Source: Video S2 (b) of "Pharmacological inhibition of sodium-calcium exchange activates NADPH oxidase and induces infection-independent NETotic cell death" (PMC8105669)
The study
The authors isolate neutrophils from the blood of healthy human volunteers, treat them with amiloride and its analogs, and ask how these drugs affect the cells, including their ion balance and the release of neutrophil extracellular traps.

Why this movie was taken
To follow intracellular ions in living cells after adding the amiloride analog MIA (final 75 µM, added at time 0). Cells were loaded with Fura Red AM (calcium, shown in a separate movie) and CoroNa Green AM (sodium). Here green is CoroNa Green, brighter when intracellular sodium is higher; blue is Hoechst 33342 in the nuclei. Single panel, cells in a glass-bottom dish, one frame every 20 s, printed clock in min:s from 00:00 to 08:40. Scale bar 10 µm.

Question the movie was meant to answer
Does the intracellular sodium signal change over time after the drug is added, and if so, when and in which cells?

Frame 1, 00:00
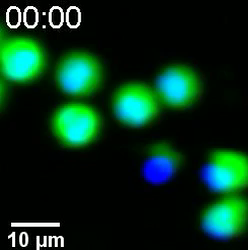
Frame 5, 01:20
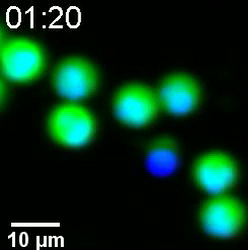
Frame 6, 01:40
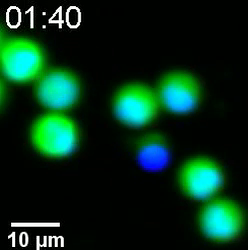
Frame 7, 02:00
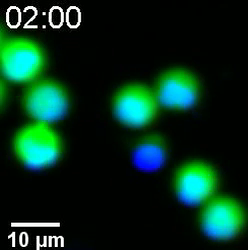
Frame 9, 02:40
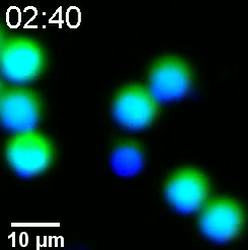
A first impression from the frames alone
CoroNa holds for about two minutes, then fades in all cells toward a plateau. Seen: CoroNa is nearly steady to about 02:00, then declines gradually; unsaturated cells end at a little under half their start, levelling off by 08:00, and the brightest cells fade visibly last because they begin saturated. From the notes: vehicle cells lose little, EIPA gives a similar fade, and Fura Red in these same cells falls from the same time. Established: NHE1 block should cut sodium entry while the pump exports. Inference: a true sodium fall is possible, but two chemically different dyes dimming together also fits shared quenching, acid effects, optical absorption by the drug or leak. By dye convention Fura Red dimming would mean calcium rises as sodium falls, so the pairing needs a decisive test.

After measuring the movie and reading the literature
Sodium dye fades after drug reaches cells
About two and a half minutes after an amiloride-type drug is added, a sodium-sensing dye fades by about half in all eight white blood cells tracked, a result the authors already published, and the movie alone cannot tell whether sodium truly falls or the dye signal is lost for another reason.

The deciding tests are missing: no leak control, sodium clamp or drug-only image exists in the movies opened, so the cause of the fade stays open.

What is seen: CoroNa dims in 8 of 8 tracked neutrophils. Only two are essentially unclipped; they hold at 1.00 until 01:40, reach 0.95 at 02:20 and 0.73 at 04:00, and settle at 0.46 from about 07:30. Five of eight level off; the two brightest are still falling at the end. Those two seem to start late only because their centres are saturated: their rims dim from about 02:00 and 02:40. Cell area in green is stable, so swelling or a focus jump is unlikely. Vehicle cells lose 11%, EIPA cells fall to 0.46 by frame 25, and ionomycin cells do not fall during a short three-minute movie.

This is published. Fig. 3c and d plot the same curves for 20 cells, and the text places the change at about three minutes. Fig. 3b appears to show two of these very cells, labelled MIA.

The movie adds a blue jump at the onset: half-time 137-155 s in 7 of 8 cells. Relatives of MIA fluoresce blue and accumulate in cells, and one body that was not blue at first becomes so. The blue could thus partly be drug. Against that, the eighth cell responds little, EIPA cells show little early blue outside the nucleus, and blue is clipped; nuclear swelling or brighter Hoechst remains nearly as likely.

Does the fade mean sodium? Some results favour the authors: Fluo-4, which brightens with calcium, rises with the drug and extra sodium prevents it, and pH is unchanged at five minutes. Others urge caution. CoroNa leaks from cells and binds sodium weakly; under assumed resting sodium and dye range, a fall to 0.46 would need near-total depletion. The first reader's idea that both dyes dim together through shared quenching fits less well: Fura Red drops earlier and then slows (0.83 against 0.90 at 02:40, 0.60 against 0.46 at the end), and the faint cell loses more Fura Red than CoroNa.

I therefore hold the observation as confirmed and ordinary, and the mechanism as undecided: a substantial sodium-independent part 0.5, mainly sodium 0.4, other 0.1. Left as new is only the blue jump, whose meaning is untested. A calcein-loaded control, sodium-clamped cells and MIA without Hoechst would decide.

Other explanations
1) True sodium fall by NCX or NHE block (authors favour NCX). For: drug-specific; Fluo-4, which brightens with calcium, rises and extra sodium prevents it. Against: size of fall; not calibrated. About 0.4. 2) Drug-triggered leak or export of dye. For: CoroNa leaks in other cells; two dyes may leave at different rates, which fits the different shapes. Against: vehicle loses only 11%; no direct evidence of onset of leak. About 0.3. 3) Shared quenching or optical effect of accumulated MIA. For: timing. Against: different kinetics of the two dyes, F's reversed ranking, related drugs excited at 340-400 nm, far from CoroNa at 492 nm, blue nearly flat from 03:20 while CoroNa keeps falling (blue is clipped). About 0.12. 4) Acid: pHrodo unchanged at 5 min, below 0.05. 5) Bleaching, drift, swelling, focus: vehicle loss small, area stable, below 0.05 each.
Separate question, the blue jump: MIA's own fluorescence in at least part, about 0.55; nuclear swelling or brighter Hoechst, about 0.45. For drug: related EIPA and HMA fluoresce and accumulate, 405 nm laser in use, one fragment gains blue; blue just outside the nuclei rises 14.2 to 20.3 over 02:00-02:40 in MIA, vehicle flat at 6-8.5. Against: F barely responds; EIPA nuclei stay partly lobed and the same measure barely changes at onset (3.5-5.1 over the same span); the measured pixel set shrinks as green fades; clipped halos grow too.

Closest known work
Nearest, opened in part: PMC8105669 (source): same cells, same fade, plotted; nothing is left as new about the fade. What I did not find there is the blue jump at the onset. PMC7118118 (passages opened): EIPA and HMA fluoresce (340-400/420 nm) and accumulate in cancer spheroids over hours; no sodium dye, no neutrophils, MIA not seen in the passages. PMC5045488 (passages opened): CoroNa leaks and has high Kd; prostate cells, no amilorides. PMC7506047 and PMC4383592: search openings only, not opened.

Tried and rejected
Shared quenching as the leading cause: weakened by different CoroNa and Fura Red time courses and by cell F. Bleaching: vehicle loses 11%. Swelling or focus: green area stable. Late onset in bright cells: clipping. Blue outside the nucleus: not conclusive, since the pixel set shrinks (2,252 to 13 in EIPA; 2,391 to 596 in MIA) and EIPA shows little early change. r=0.99 of the bottom patch with the fade: one patch, two monotonic curves, step correlation 0.35. Piecewise fits for clipped A and C and for Fura Red of G: not used. EIPA frame 27: not used as end value because one cell is lost. Searches for amilorides disturbing ion dyes: no direct case.

